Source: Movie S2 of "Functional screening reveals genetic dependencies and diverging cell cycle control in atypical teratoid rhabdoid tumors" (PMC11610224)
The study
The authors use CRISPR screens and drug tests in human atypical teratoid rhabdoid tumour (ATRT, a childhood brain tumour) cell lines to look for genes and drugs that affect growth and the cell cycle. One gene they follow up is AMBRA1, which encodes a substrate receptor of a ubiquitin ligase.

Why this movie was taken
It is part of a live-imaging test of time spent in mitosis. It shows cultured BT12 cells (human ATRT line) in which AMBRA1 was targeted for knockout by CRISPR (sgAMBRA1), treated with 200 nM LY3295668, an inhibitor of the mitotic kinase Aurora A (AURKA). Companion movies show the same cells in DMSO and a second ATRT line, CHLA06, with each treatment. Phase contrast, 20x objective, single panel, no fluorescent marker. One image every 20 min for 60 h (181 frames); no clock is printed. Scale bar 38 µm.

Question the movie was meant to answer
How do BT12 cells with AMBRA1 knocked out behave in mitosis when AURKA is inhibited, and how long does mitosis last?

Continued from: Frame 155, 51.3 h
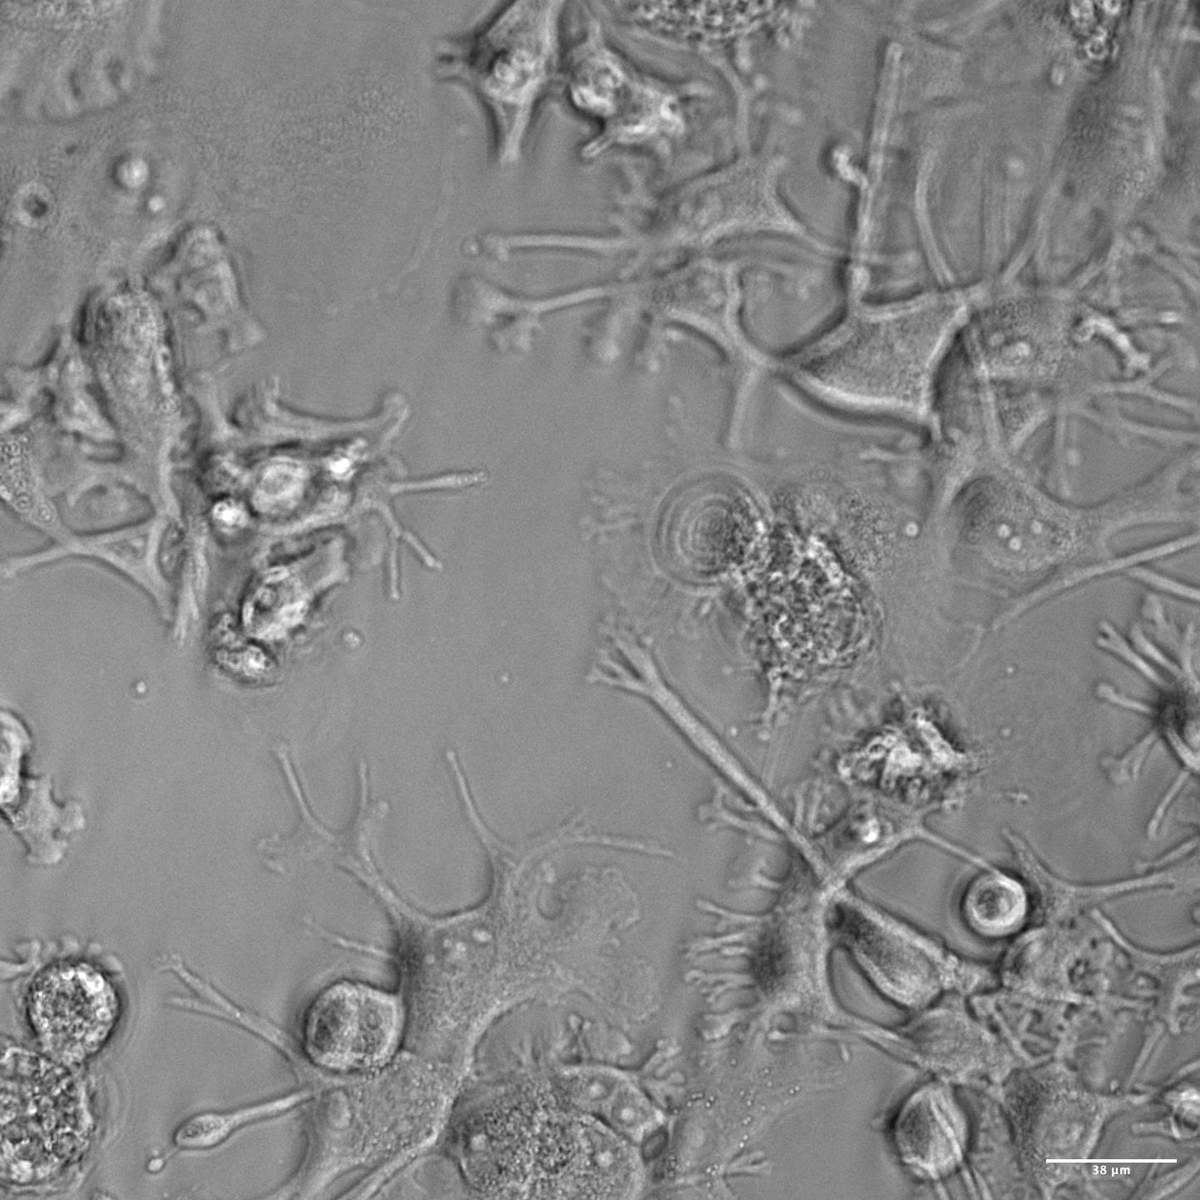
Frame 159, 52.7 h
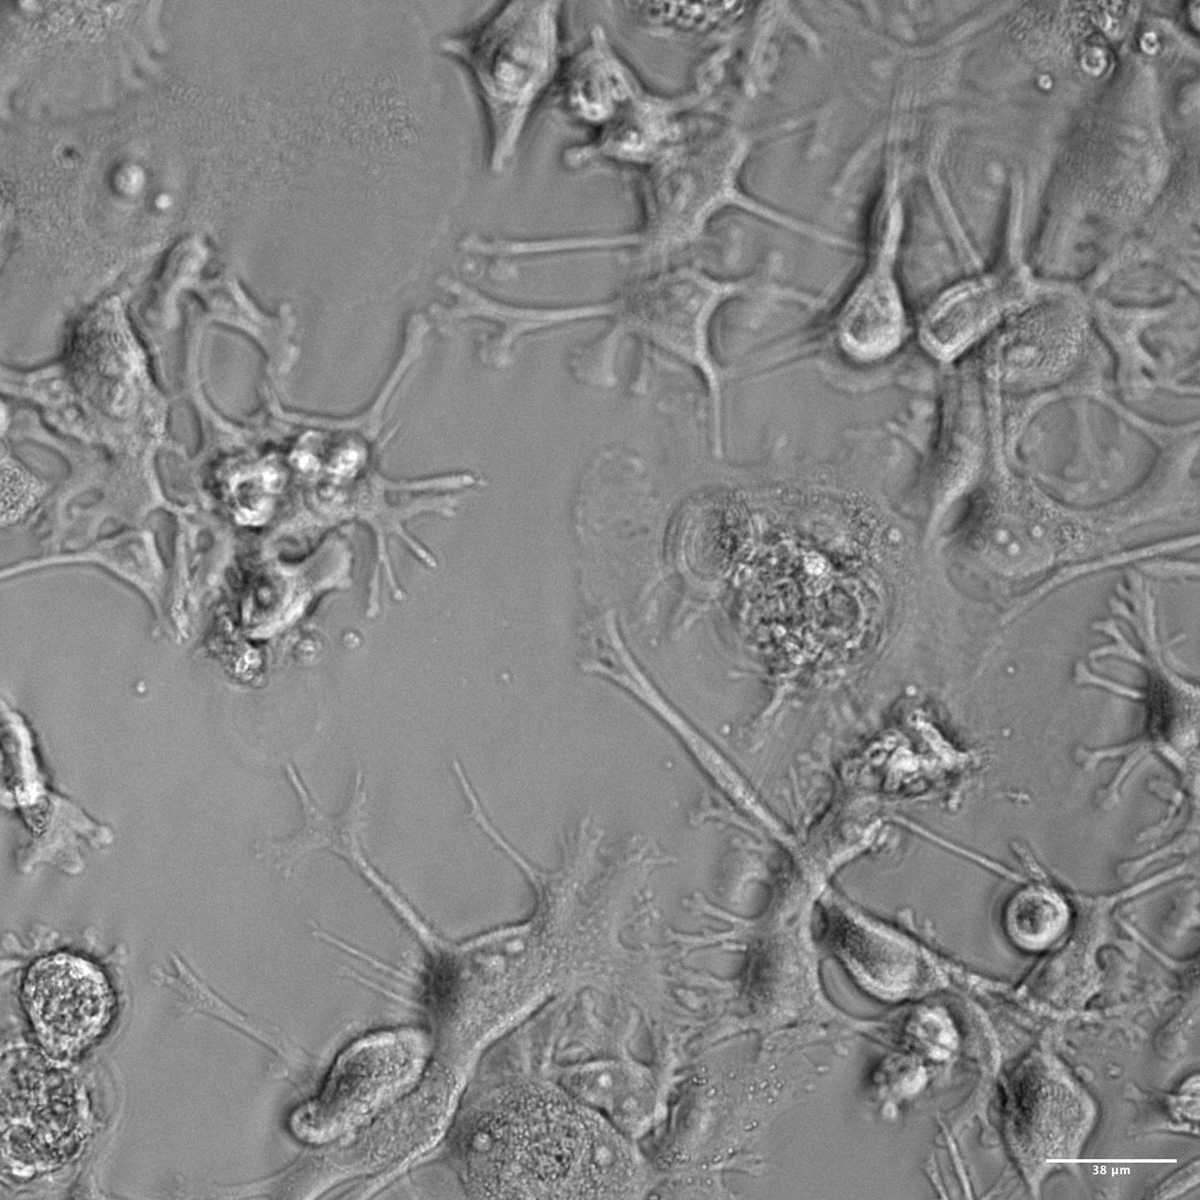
One lower-right cell probably completes mitosis quickly. The round cell seen there at 51.3 h becomes a roughly 25 µm sphere and stays single through 52.3 h; by 52.7 h two smaller, lumpy bodies lie in its place. Division within about 1.4 h is likeliest, with cortical blebbing during cytokinesis, though fragmentation would look similar until they respread.

In the upper central colony, the taut polygon narrows to a V-shaped strap by 52.0 h and becomes two tethered bodies by 52.3 h. No clear sphere appears between, so this may be division with incomplete rounding, or two overlapping cells recoiling apart.

The lower central sphere stays undivided. From 52.0 h it reels in a knobbed process and lengthens into a bean without a definite furrow, so early cytokinesis, mitotic exit without division and non-mitotic contraction remain possible.

In the left cluster, the clump splits into several unequal refractile globules, favouring apoptotic fragmentation, while a neighbour extends arms. The lower-right long-rounded sphere persists past 18 h.

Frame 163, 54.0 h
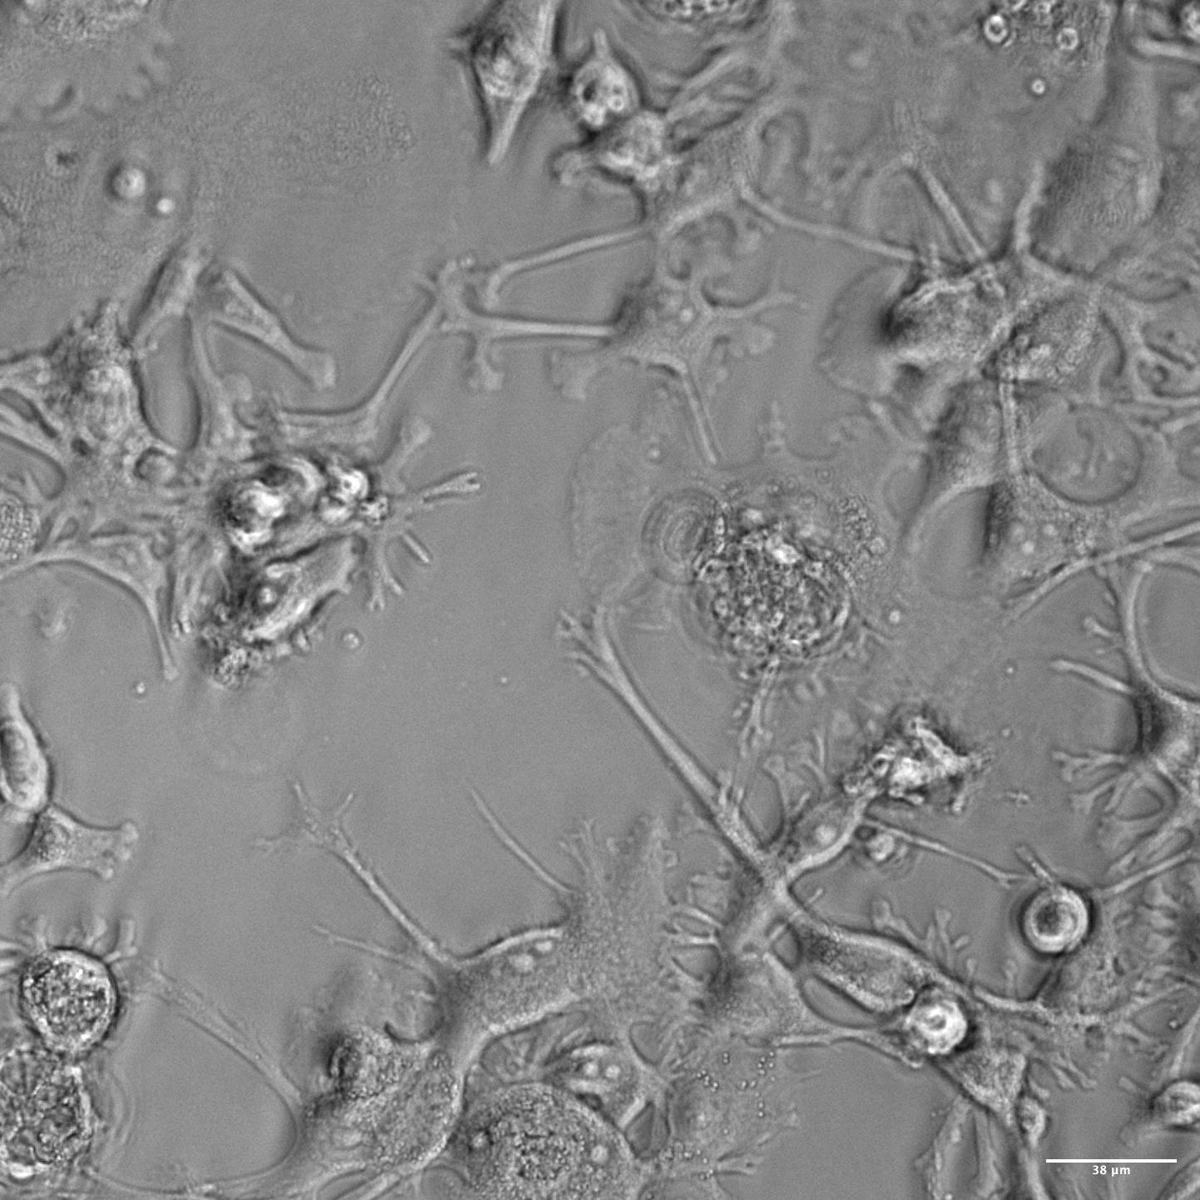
Outcomes diverge among the cells that recently rounded. In the lower-right cluster, the tethered, pear-shaped cell becomes nearly spherical by 53.3 h, and by 53.7 h an angular cell, a second ovoid body strung on the lower tether and a small fragment lie in its place. The ovoid slides down its tether and is leaving the field by 54.0 h, so this is probably another mitosis of about 1 h, with one daughter staying.

Its neighbour weakens my earlier division reading: the two lumpy bodies draw back into one elongated mass by 53.0 h, then a compact, refractile body about 18 µm across. Furrow regression could rejoin the halves, but the shrinkage and blebbing favour early death.

The lower central bean flattens by 53.3 h without resolvable daughters, leaving mitotic slippage, non-mitotic contraction or hidden division possible. In the upper central colony, the two tethered bodies join into a dumbbell at 53.0 h and then one mass, which flattens behind a broad new lamella. If they were the halves of one cell, the furrow has regressed; if they were two overlapping cells, they have only recoiled together. Separate daughters are not resolved.

The long-rounded sphere persists past 19 h, still too long for an ordinary mitosis.

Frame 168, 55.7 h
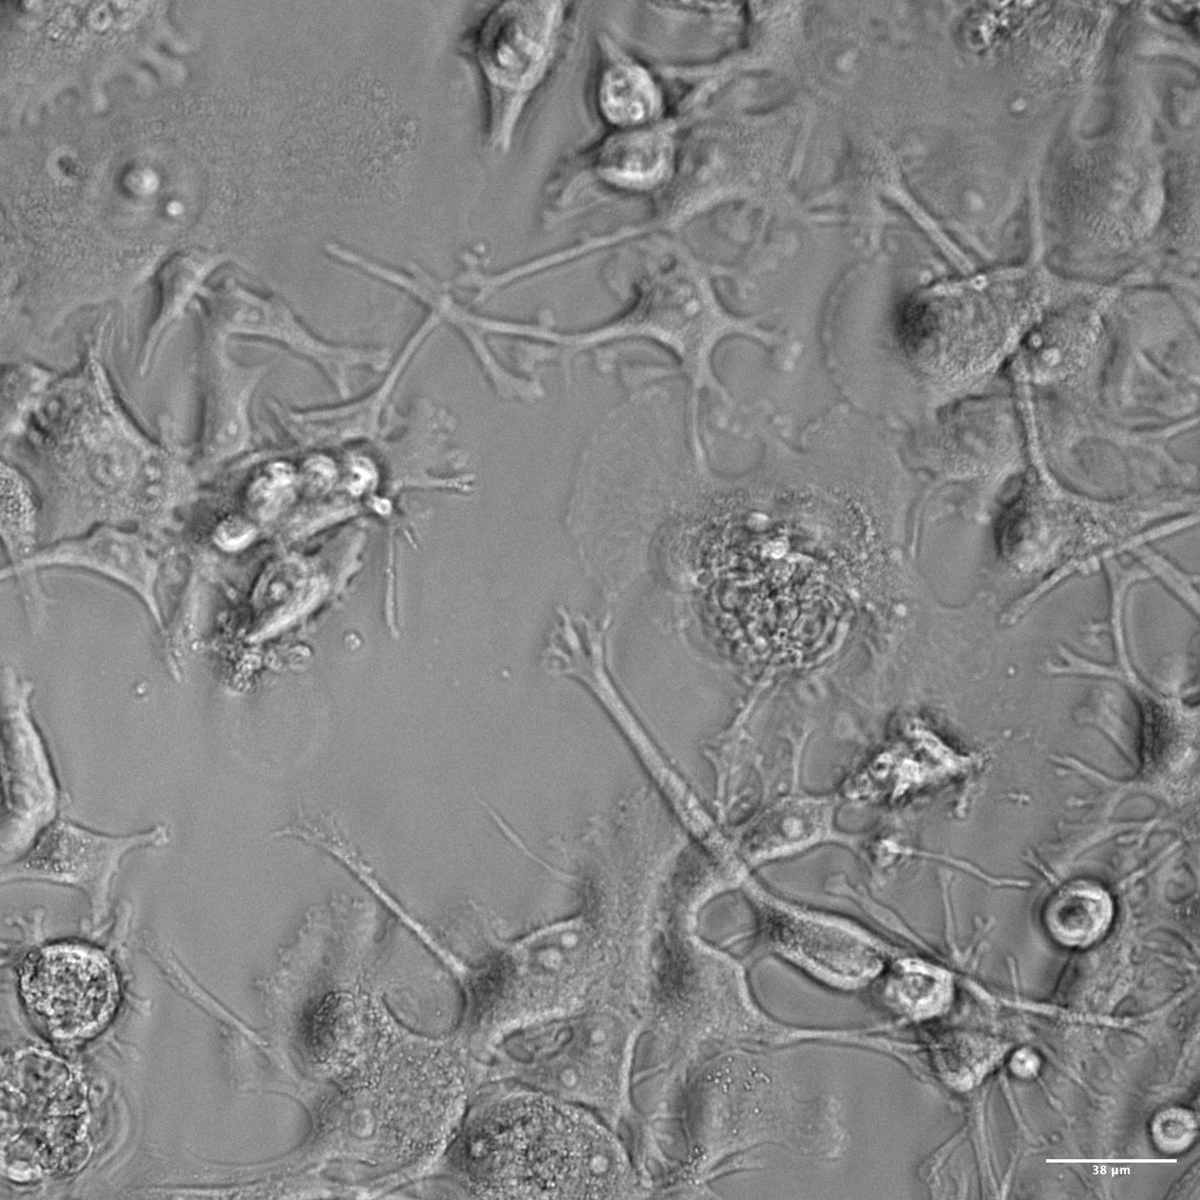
Respreading and remodelling dominate here, with no clear new division in the cells that can be followed. In the lower-right cluster, the compact refractile body turns irregular and knobby by 55.0 h, then becomes smoother and a little wider against its neighbour by 55.7 h. That reversible blebbing suggests an active actomyosin cortex and weakens my early-death reading; post-mitotic recovery, perhaps after a failed furrow, is now plausible, but its nuclei cannot be counted.

The angular cell beside it stays attached, and a sphere of only about 9 µm sits at its edge from about 54.7 h. It is much smaller than half of the parent and was already separate when the angular cell and the tethered ovoid appeared, so it is more likely a shed fragment than a daughter.

In the left cluster, the clump resolves into a row of small refractile globules, supporting apoptotic fragmentation. The large cell that recoiled at 44.3 h and blebbed now spreads into a broad sheet, so it has returned to interphase, although no division into two was seen. The long-rounded lower-right sphere persists about 21 h after rounding.

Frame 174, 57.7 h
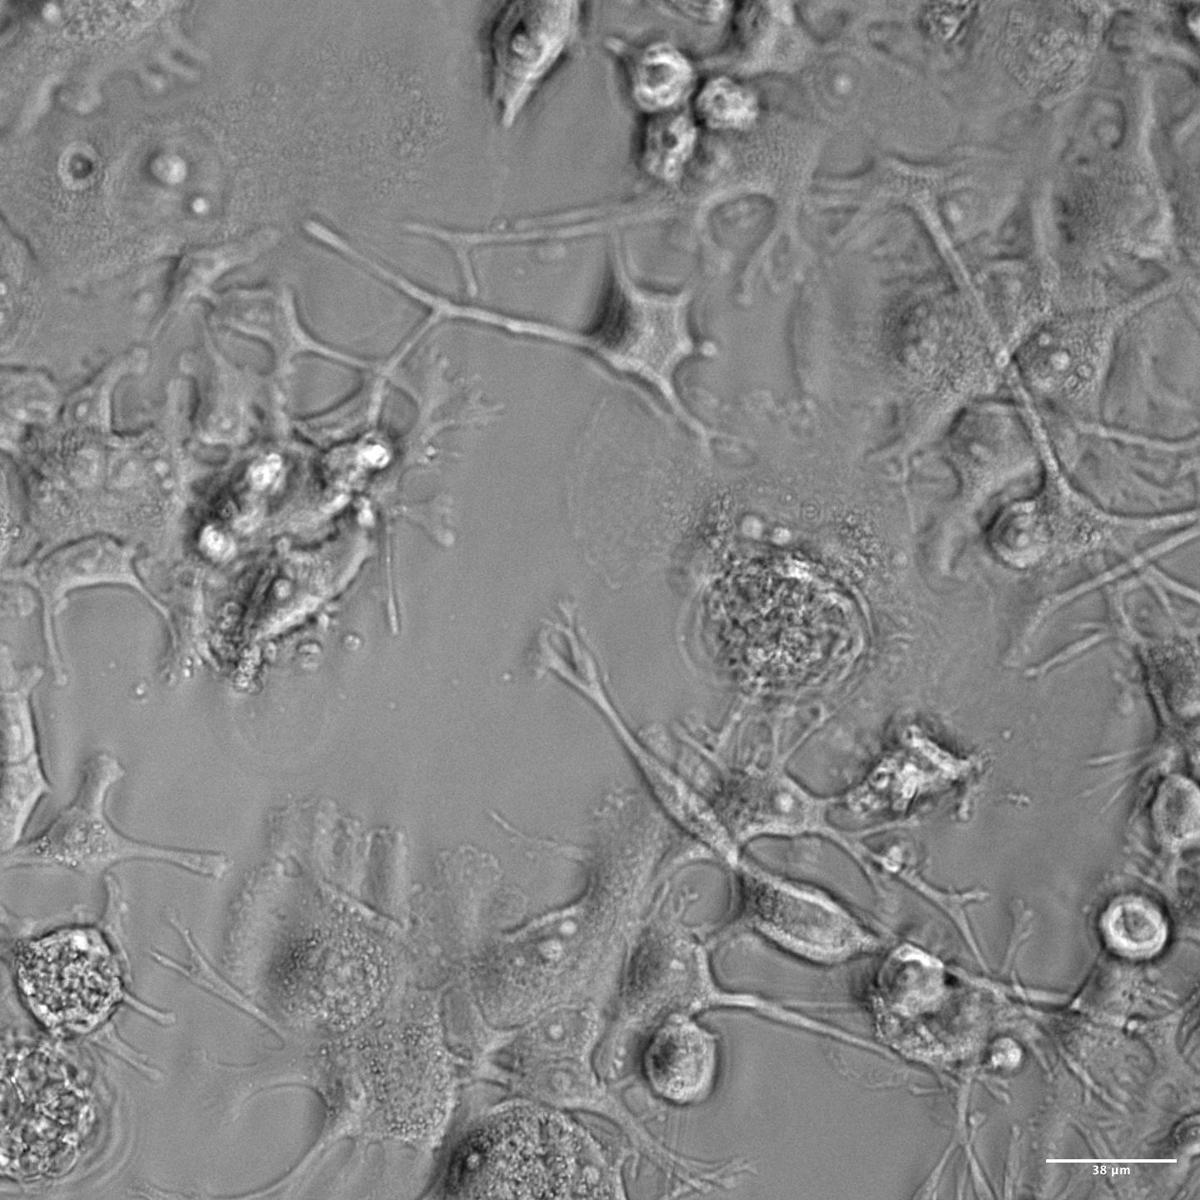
Aurora A-inhibited cells are still dividing near the end of the treatment. At the top of the central colony, two tethered cells become rounder by 56.3 h, and three compact cells lie there from 57.0 h. One has most likely divided about 1 h or less after clear rounding, although a hidden third cell could have emerged and chromosome errors would not show.

In the lower central group, a flat granular cell recoils into a pear-shaped body between 56.3 and 56.7 h, then an ovoid about 21 by 26 µm. It is still single after 1 h, so mitotic entry is probable but non-mitotic contraction remains possible. The branched cell beneath the colony pulls up into a taut star by 57.7 h, a gathering that preceded division in others.

In the lower-right cluster, a thin, ruffled margin spreads beneath the once-blebbing body by 57.7 h; it seems to belong to the angular neighbour, so the body itself stays rounded and its recovery is unproven. The tiny sphere beside it does not spread, favouring a shed fragment. The long-rounded sphere persists past 22 h.

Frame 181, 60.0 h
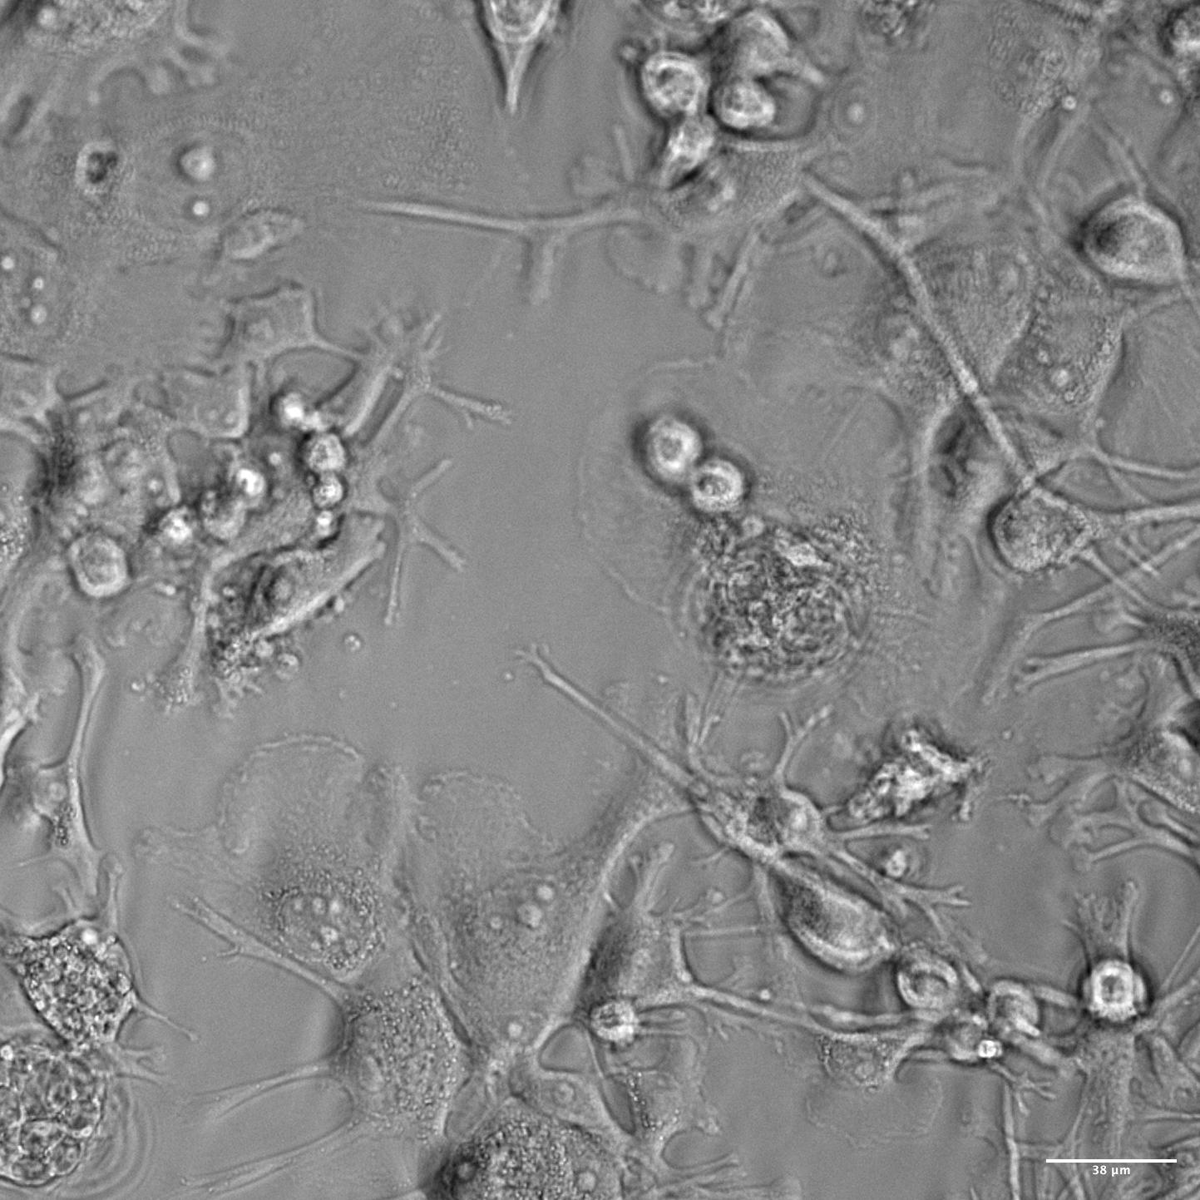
Aurora A-inhibited cells are still entering and completing mitosis as the movie ends, so 60 h of drug has not produced a general arrest. The star-shaped cell beneath the upper colony pulls in its arms by 58.3 h, is a compact ovoid at 58.7 h and becomes two similar cells of about 16 µm by 59.3 h: its gathering did lead to division, in about 1.3 h. The lower central ovoid also becomes two by 58.3 h, under 2 h after recoiling, confirming mitotic entry. In the lower-right cluster, a cell that rounds beneath the tiny sphere is replaced by two bodies in the final frame, possibly one more division.

The cost of abnormal mitosis also shows. The left-cluster cell that recoiled at 44.3 h and blebbed is now flat, with what look like two nuclei side by side from about 57.7 h, as expected after failed cytokinesis, though overlapping cells could mimic this. The once-blebbing lower-right body stays a smooth, unspread sphere, and the long-rounded sphere persists past 25 h. A left-cluster cell and an upper-right cell gather late, possibly for mitosis.

Across the movie, most followed divisions took about 0.7–2 h from clear rounding to two cells. Some cells died or stayed single, and chromosome errors remain invisible.

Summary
These BT12 cells, targeted for AMBRA1 loss, kept cycling through 60 h of Aurora A inhibition. A cell about to divide pulled in its arms, rounded while still tethered, split and respread. Clear sequences ended in two cells at about 5.3, 10.3, 11.3, 11.7, 14.3, 15.7, 18.7, 19.0, 27.3, 28.0, 29.3, 37.3, 40.0, 43.3, 44.0, 44.3, 47.0, 48.7, 58.3 and 59.3 h. Aurora A normally supports centrosome maturation and bipolar spindle assembly, so repeated division into two suggests that spindles usually became good enough to satisfy the checkpoint, or that inhibition was incomplete. Some daughters rebuilt adhesions within about two hours.

Other cells fared differently. One left-cluster cell stayed rounded for two hours and fragmented at 17.0 h, possibly in mitosis, and the large flat central cell collapsed into a blebbed remnant by 27.0 h without obvious mitotic rounding. At least two cells rounded or domed up and flattened again without visible daughters. The field became more crowded through division, spreading and probably cells moving in. Known cyclin D stabilisation after AMBRA1 loss (PMC8377120) could help sustain cycling, but the movie cannot test that.

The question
The movie answers the question partly. Most mitoses that could be followed took about 0.7–2 h from clear rounding to two cells, and fast ones continued to the end. The longest clear one in a dividing cell was about 2 h fully rounded, ending at 28.0 h. No general arrest developed, although this inhibitor, which is highly selective for Aurora A, arrests some other tumour lines (PMC8345130). Slow, failed or lethal mitoses occurred in individual cells. Rounding is only a proxy for mitosis, 20 min sampling blurs short durations, and clean divisions are easiest to follow, which biases the estimate. Chromosome errors are invisible. In the DMSO companion, rounded episodes show a similar spread of durations in a crude survey that lumps mitotic cells, daughters and dying cells, so a large delay is not apparent but a modest one cannot be excluded. AMBRA1's role needs a control guide.

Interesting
1. Some cells may have left mitosis undivided. A central cell domed up at 14.3–17 h, respread as one cell with several nucleoli, probably gathered again at 50.3 h, and was pulled into two bodies that rejoined. A left-cluster cell recoiled at 44.3 h, blebbed, flattened and later showed what look like two nuclei. An upper-left flat cell also keeps an unusually large nucleus, roughly 30–35 µm, from about 39 h to the end. Another Aurora A inhibitor produced slippage and multinucleated cells elsewhere (PMC5356694). My confidence is moderate; H2B imaging, DNA content and centrosome counts would test it.

2. A lower-right cell rounded by 34.7 h, and a sphere from that group stayed unspread past 25 h. It could be a poorly attached daughter, a cell that left mitosis without flattening, or a dying cell. The persistence is fairly certain, its identity less so. H2B and cyclin B1 reporters with a death dye would separate these.

3. Large granular, vacuolated bodies recur: the central one swelled to about 40 µm by 18.3 h, and similar ones lie at the lower-left edge from 41.0 h. They might be engulfing neighbours, stressed or dying. I am sure of the appearance only. Mixed labelled cells, LysoTracker and caspase reporters would help, compared with DMSO.

